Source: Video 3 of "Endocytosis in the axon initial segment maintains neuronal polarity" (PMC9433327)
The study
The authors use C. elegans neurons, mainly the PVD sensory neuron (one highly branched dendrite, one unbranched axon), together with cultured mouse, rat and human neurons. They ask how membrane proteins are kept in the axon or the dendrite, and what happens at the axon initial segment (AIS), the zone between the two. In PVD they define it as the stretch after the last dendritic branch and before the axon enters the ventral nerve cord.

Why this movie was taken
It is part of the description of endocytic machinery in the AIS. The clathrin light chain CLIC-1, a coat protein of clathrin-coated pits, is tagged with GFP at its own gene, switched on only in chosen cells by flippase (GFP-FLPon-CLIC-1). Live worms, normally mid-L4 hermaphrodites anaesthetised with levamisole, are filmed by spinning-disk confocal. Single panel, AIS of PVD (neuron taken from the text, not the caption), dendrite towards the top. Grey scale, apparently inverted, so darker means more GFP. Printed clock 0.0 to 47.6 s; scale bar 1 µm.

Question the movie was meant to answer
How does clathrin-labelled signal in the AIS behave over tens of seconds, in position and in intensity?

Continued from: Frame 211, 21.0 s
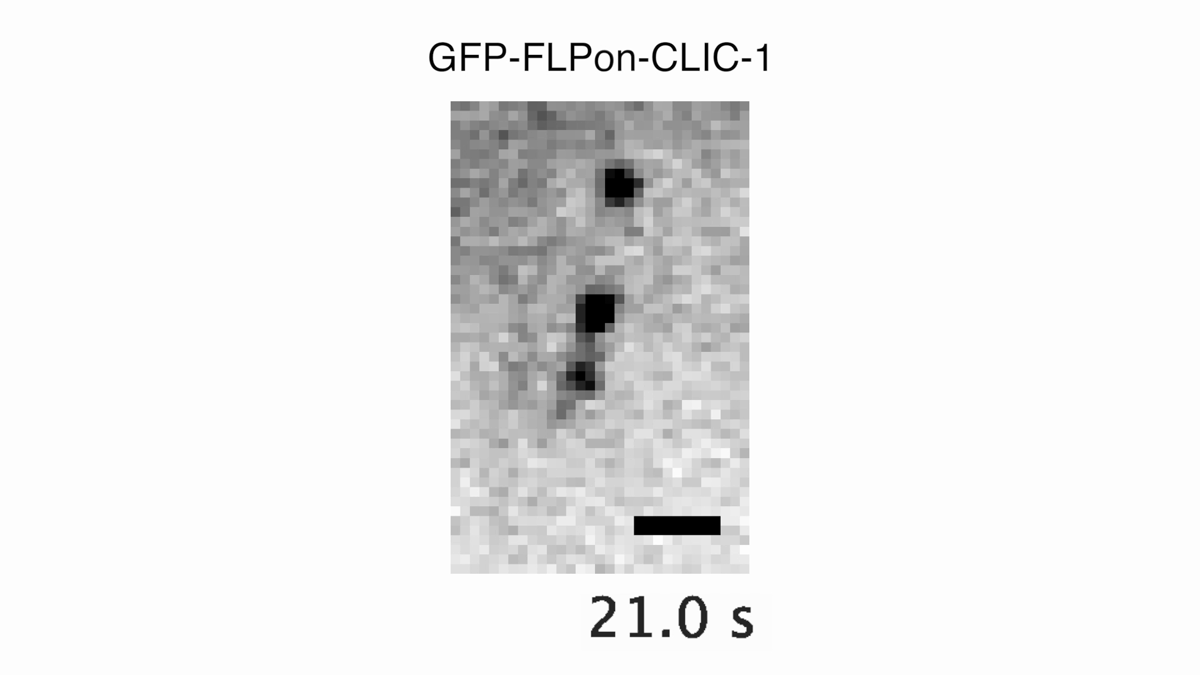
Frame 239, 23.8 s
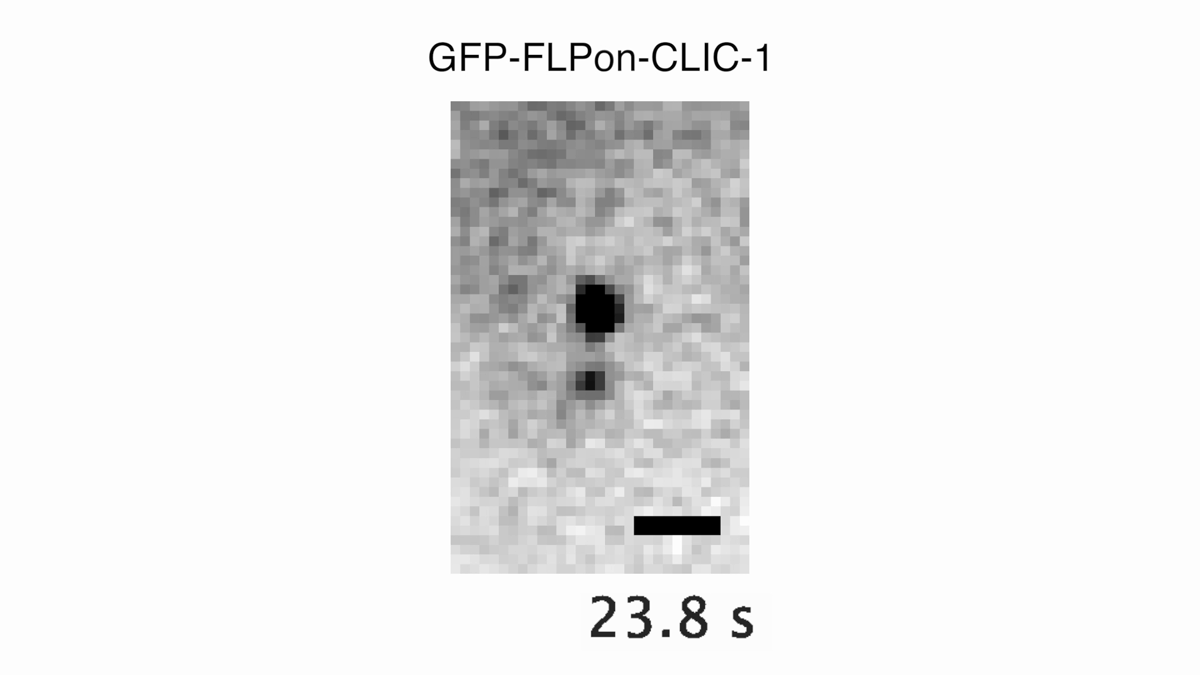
The travelling clathrin structure has probably reached the strong assembly in the AIS, after moving in two steps. It nearly pauses at 22.4 s, advancing only about 0.1 µm, then is gone by 23.8 s while the strong assembly's saturated CLIC-1 core becomes broader. Covering the remaining 1.4 µm or so in one 1.4 s interval needs about 1 µm/s, still plausible for a kinesin. A pause followed by a faster run is common for motor-driven endosomes in other neurons.

The broader signal could mean docking, fusion with a larger endosome, or two structures too close to resolve. The crossing itself is not caught, so loss from the focal plane or return toward the dendrite remains possible; complete uncoating of so strong a signal within 1.4 s is less likely.

The smaller partner dims, then partly regains CLIC-1 at nearly the same site, within its earlier flicker. The linking band fades again. If the newcomer stays with the strong assembly, the AIS is halting moving clathrin as well as holding fixed clathrin.

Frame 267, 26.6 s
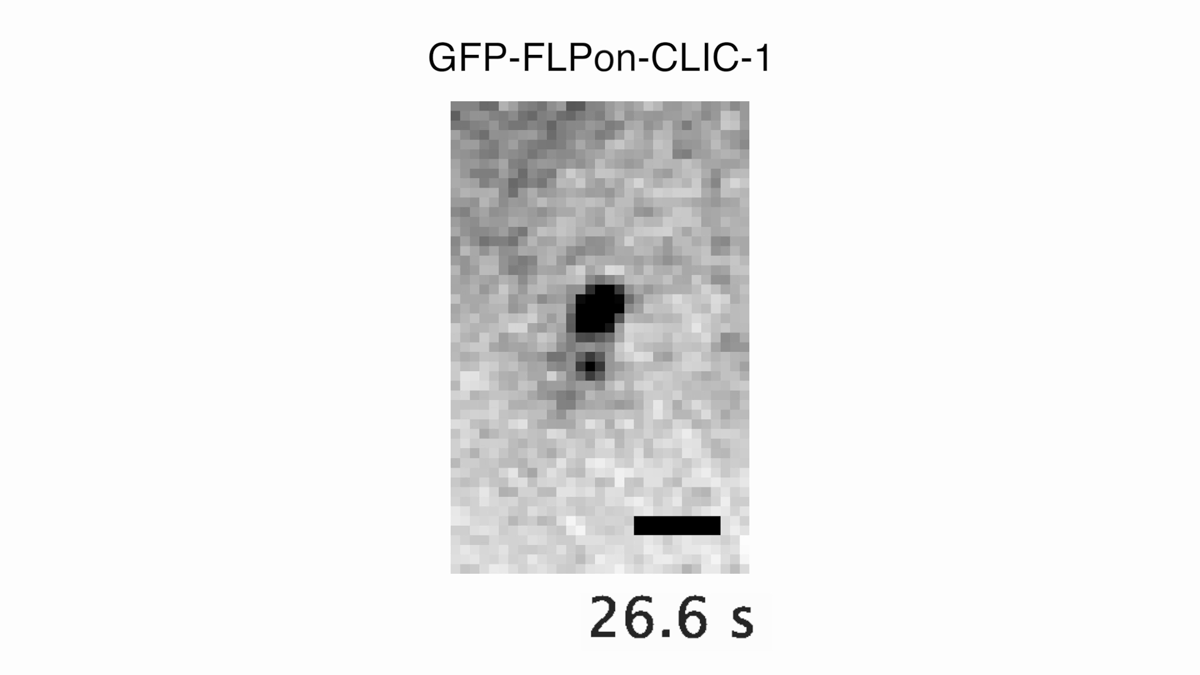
The strong clathrin assembly in the AIS keeps its broad saturated core through 26.6 s, and no travelling structure reappears on either side. This supports the newcomer having stopped there, though loss from the focal plane remains possible. The core becomes oblique and elongated by 26.6 s, as two clathrin-bearing structures lying side by side, or one deforming endosome, would appear. Docking therefore remains as likely as fusion, and saturation prevents testing whether total CLIC-1 increased.

The smaller partner retains its clathrin but shifts toward the strong assembly, from about 0.85 to 0.65 µm away in two small steps. At roughly 0.07 µm/s, this is much slower than the newcomer's run and close to the resolution limit. It fits a tethered endosome shifting locally, or clathrin redistributing within a patch, better than sustained motor transport. Because the gap was about 0.7 µm earlier, this is probably a return within a confined range, so "fixed" should mean confined rather than immobile. A faint extension still points toward the axon, without a resolved carrier leaving.

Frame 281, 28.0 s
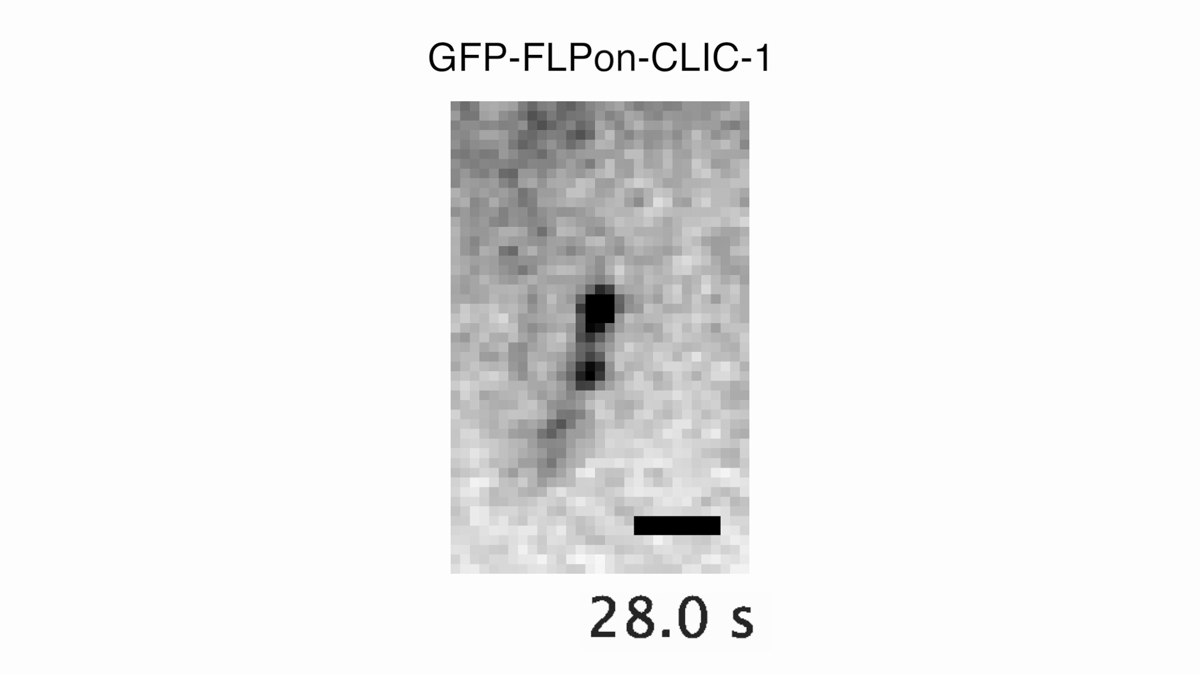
The newcomer has probably left again: the strong clathrin assembly in the AIS returns to about the size it had before the visit, and within the same 1.4 s clathrin signal spreads along the axon. Its saturated CLIC-1 core, enlarged by about 60% from 23.8 to 26.6 s, falls to roughly half that area and loses its oblique shape, but stays centred at the same place. Beyond the partner, a weak streak now runs along the neurite to about 2 µm from the strong assembly, the strongest signal yet on this stretch. A vesicle released from the assembly and moving during the exposure would be drawn out into such a streak. The newcomer may therefore have paused beside the assembly and gone on toward the axon, rather than fused with it.

The streak carries only about half the newcomer's signal, so part of it may have left the focal plane or stayed behind. The partner also gains CLIC-1 about 0.7 µm away. A slight tilt or focus change that favours the axon side would explain these gains, and the assembly could simply have become more compact, but its return to the earlier size would then be a coincidence. Release is the likelier reading; no intact spot is caught leaving.

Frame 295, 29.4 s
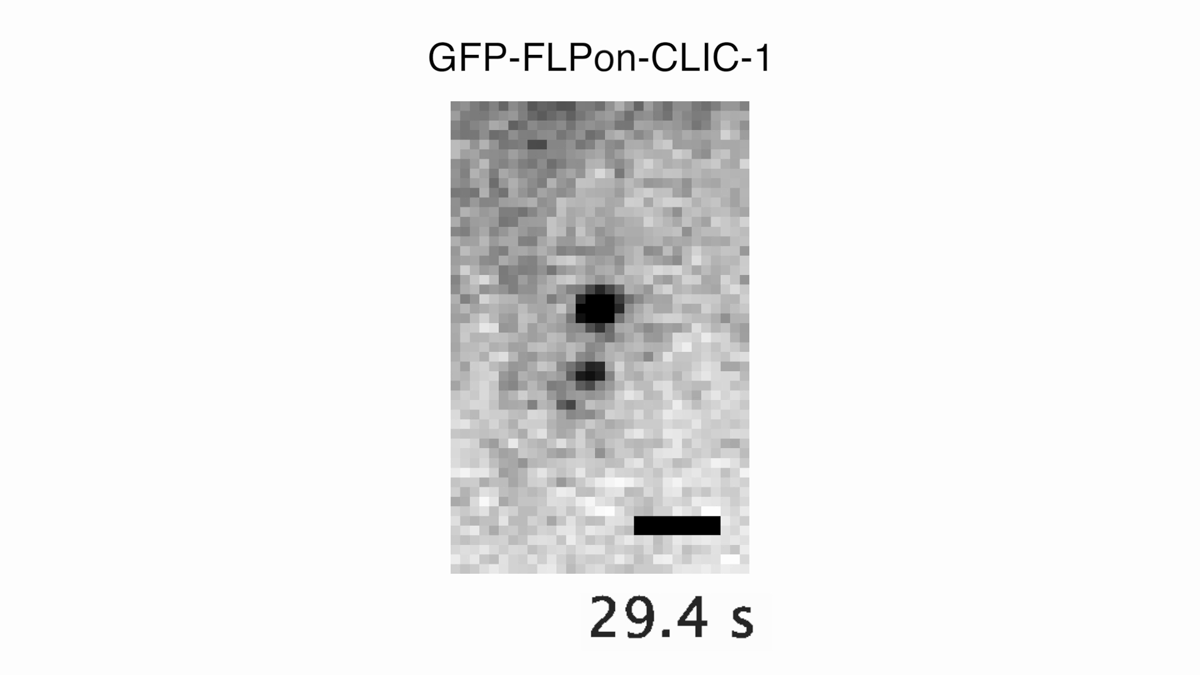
The clathrin toward the axon retreats to its usual sites in the AIS, while the strong assembly keeps the compact form it had before the newcomer came. The streak along the neurite and the band linking the two assemblies fade together within 1.4 s, and no carrier is seen farther along the axon. That does not exclude a vesicle travelling on: from the far end of the streak, one keeping about 1 µm/s would reach the edge of the field in this interval. A brief focus change that exposed weak signal along the neurite is the other explanation.

If focus alone had shrunk the strong assembly, its CLIC-1 core should have widened again as the streak faded. It is only slightly wider and has not regained the oblique shape of 26.6 s. This favours a real departure of the newcomer, or compaction of the assembly, over a passing tilt.

The partner stays about 0.75 µm away. A small spot about 1.2 µm from the strong assembly matches the third site, perhaps a membrane patch or endosome where clathrin recurs, although the signal is near noise.

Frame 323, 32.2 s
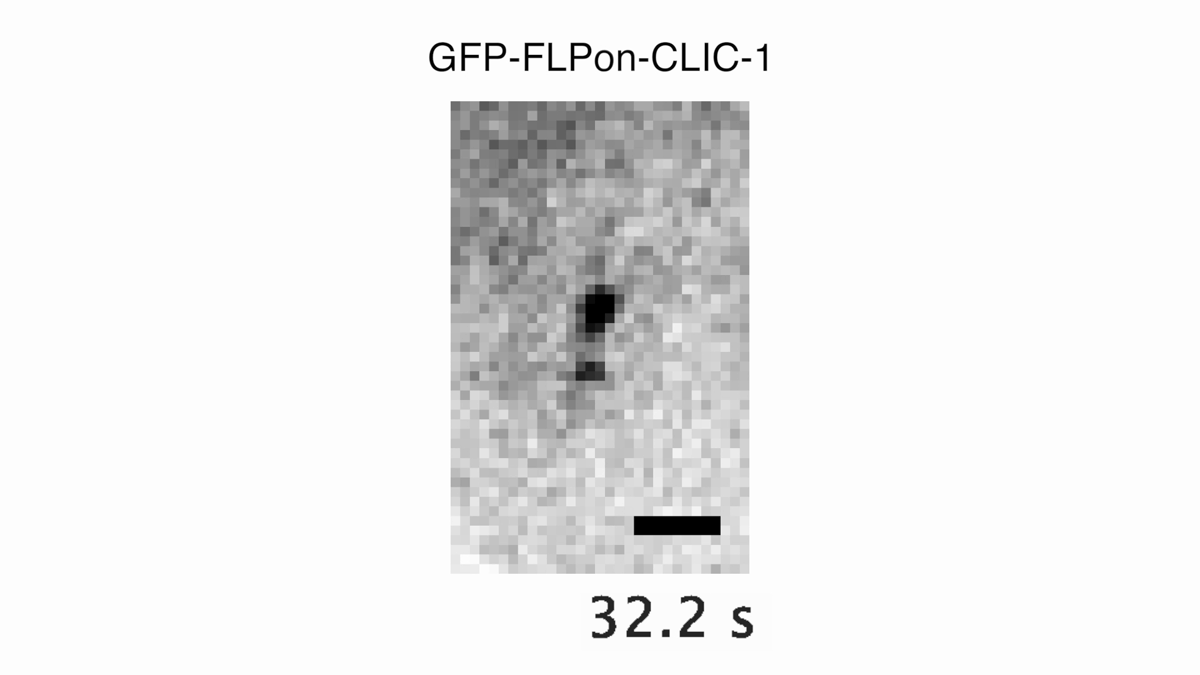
The two main clathrin assemblies keep their places in the AIS, and the strong one stays at the size it had before the newcomer's visit. The broad form of 23.8–26.6 s has now been absent for about 4 s, so the visit looks temporary: the mobile clathrin paused here and has not returned. By 32.2 s the saturated CLIC-1 core is drawn out along the neurite, but its area remains within the pre-visit range. There is therefore no sign that the resident assembly itself lost clathrin, although saturation would hide a modest change.

The partner, still about 0.7 µm away, dims by 32.2 s, within its earlier range. The third-site spot is gone by 30.8 s, leaving weak signal trailing toward the axon. Faint signal also reaches toward the dendrite beside the strong assembly. Because this weak signal now lies on both sides, it is probably dilute cytosolic clathrin or small unresolved coats near the detection limit, rather than a carrier moving one way. No clathrin is seen passing between the assemblies.

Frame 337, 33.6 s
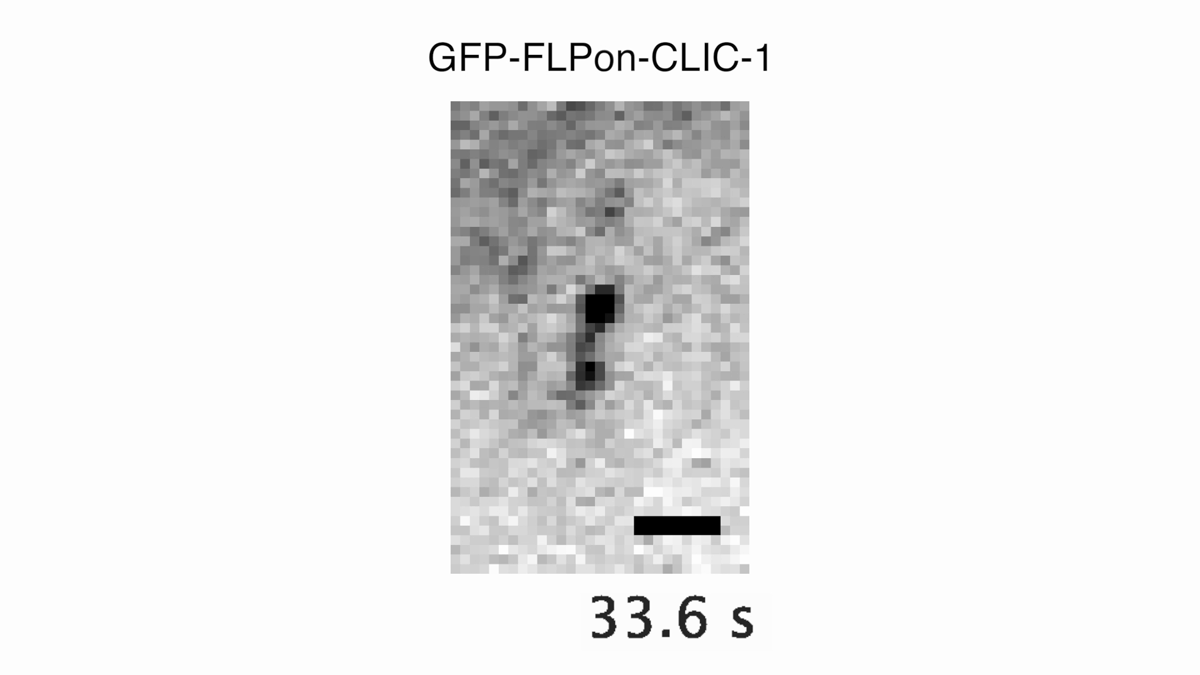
The clathrin linking the two main assemblies in the AIS strengthens until they form an almost continuous chain, while both ends stay near their usual places. The band's CLIC-1 signal is now clearly above the surrounding neurite, and the partner, about 0.7 µm from the strong assembly, regains a dark core. The band has come and gone here several times, so a lasting membrane structure whose clathrin or focus varies, such as a tubular endosome or a row of small pits, fits better than a single passing carrier. Clathrin moving between the assemblies remains possible, but no discrete spot is seen crossing, and the strong assembly's saturation would hide a modest loss.

The strong core is compact, among the smallest it has been. Toward the dendrite, a weak, diffuse patch lies on the neurite about 1.2 µm from the strong assembly. It could be a small clathrin-bearing carrier or a short-lived coat, but it is much weaker than the earlier newcomer and only slightly above noise, so only further movement would establish transport.

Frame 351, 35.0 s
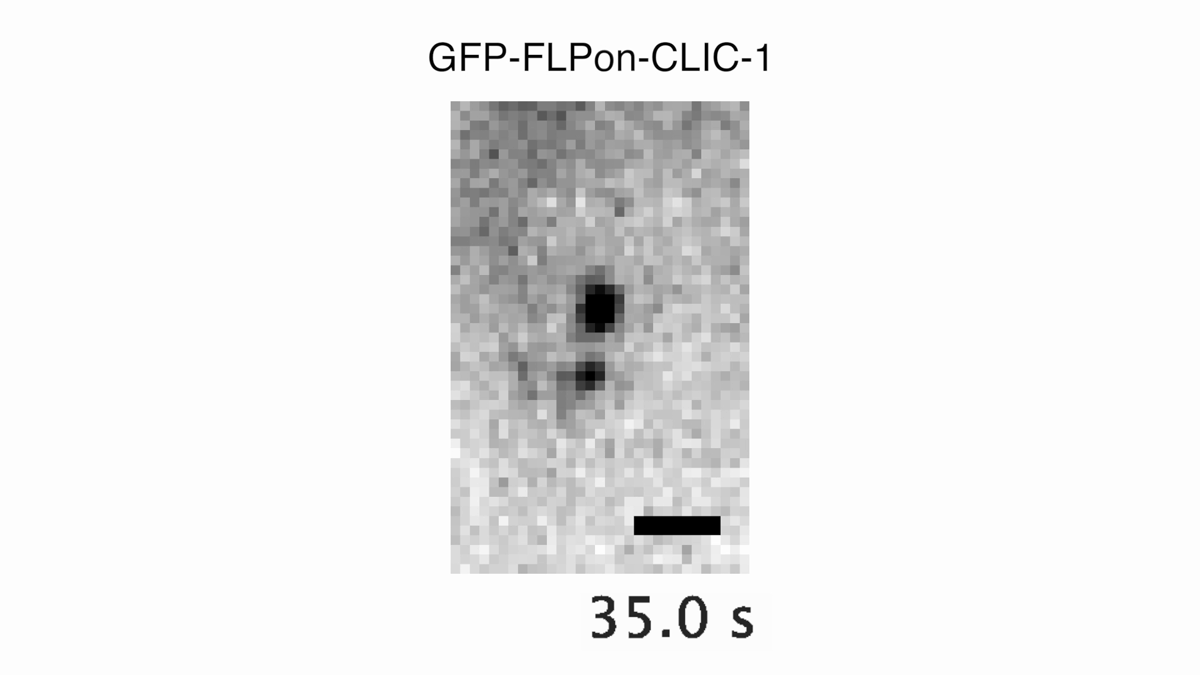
The clathrin chain in the AIS resolves back into two separate assemblies within 1.4 s: the linking band fades, while the partner keeps its dark core about 0.8 µm from the strong assembly. At the same time the strong assembly's saturated CLIC-1 core grows by roughly half, mostly along the neurite, and so returns to its usual size from the small form of 33.6 s. Clathrin from the band may have been drawn into it, as when an endosomal tubule retracts or small carriers merge. No inward movement is caught, however, and a slight focus change favouring the strong assembly could look the same. Local uncoating of the band is also possible.

The core remains well short of the broad form of 23.8–26.6 s, so this is ordinary fluctuation of the resident assembly and does not suggest that the newcomer has come back.

Toward the dendrite, the weak patch is almost gone and leaves no successor nearer the strong assembly, so it gains no support as a carrier. Faint signal still trails from the partner toward the axon, without a resolved spot leaving.

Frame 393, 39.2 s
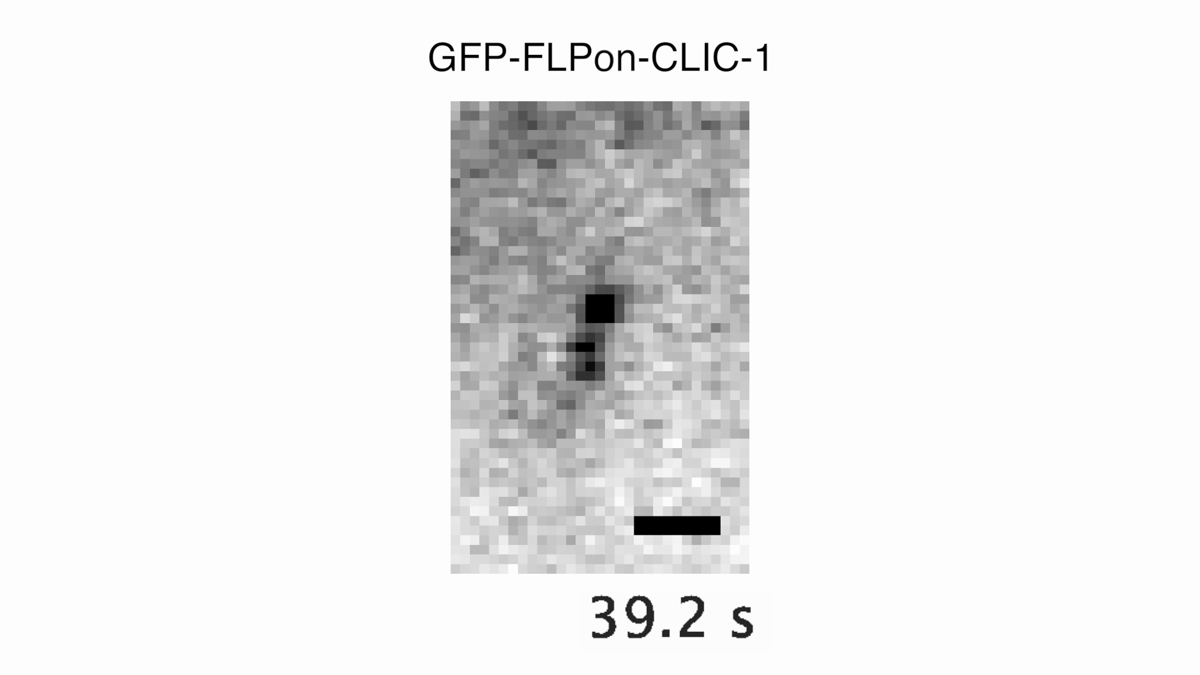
Clathrin returns between the two assemblies as the strong one's core becomes slightly smaller, reversing the change seen at 35.0 s. The strong assembly keeps its usual size through 36.4 s with a clear gap beside it. By 37.8 s its saturated CLIC-1 core has contracted a little and the linking band is back. At 39.2 s the band brightens into a dense point about 0.5 µm from the strong assembly, touching the partner, which is still about 0.7 µm away.

Outside the newcomer's visit, a strong band has tended to go with a small core, though only loosely. A tubular endosome extending and retracting, or small clathrin carriers leaving and rejoining, would produce this. Small tilts or focus changes could too, and they gain some support because the partner brightens together with the band at 37.8 s.

The dense point and the partner are only about 0.2 µm apart, too close to separate reliably, so the partner may simply have lengthened toward the strong assembly. No spot is followed across the gap, and clathrin transfer remains a guess.

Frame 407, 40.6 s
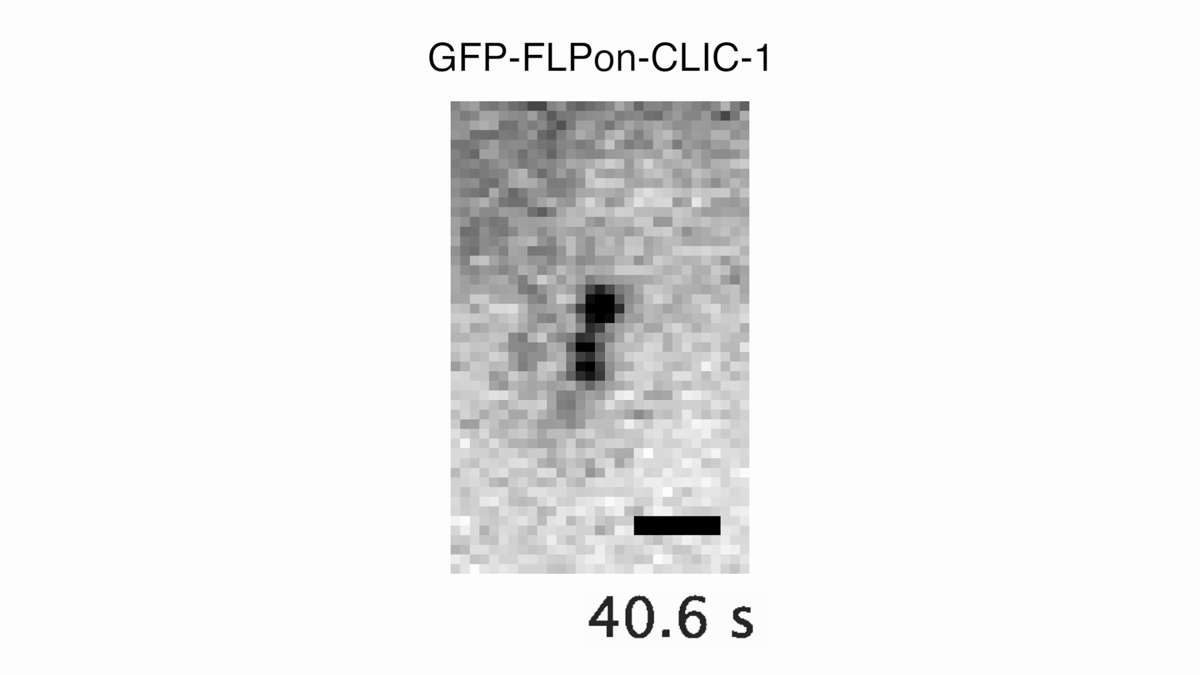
The clathrin chain in the AIS persists: the dense point about 0.5 µm from the strong assembly stays where it was at 39.2 s, and the partner beside it, at about 0.7 µm, gains a little CLIC-1, so the two main assemblies are again joined almost continuously. The point's persistence fits a small coated site or one end of a lengthened partner better than a carrier running between the assemblies. It occupies nearly the same place as the weaker assembly seen at the start of the movie, so clathrin may be recruited there repeatedly.

The strong assembly changes little. Its saturated core is slightly rounder but remains small while the band is strong, in keeping with the loose inverse tendency noted at 39.2 s, and the faint signal near the third site does not clearly increase. Only the partner's gain stands out, and it is small, so neither a shared focus improvement nor simultaneous recruitment at several sites is needed. No clathrin is seen moving between the assemblies.

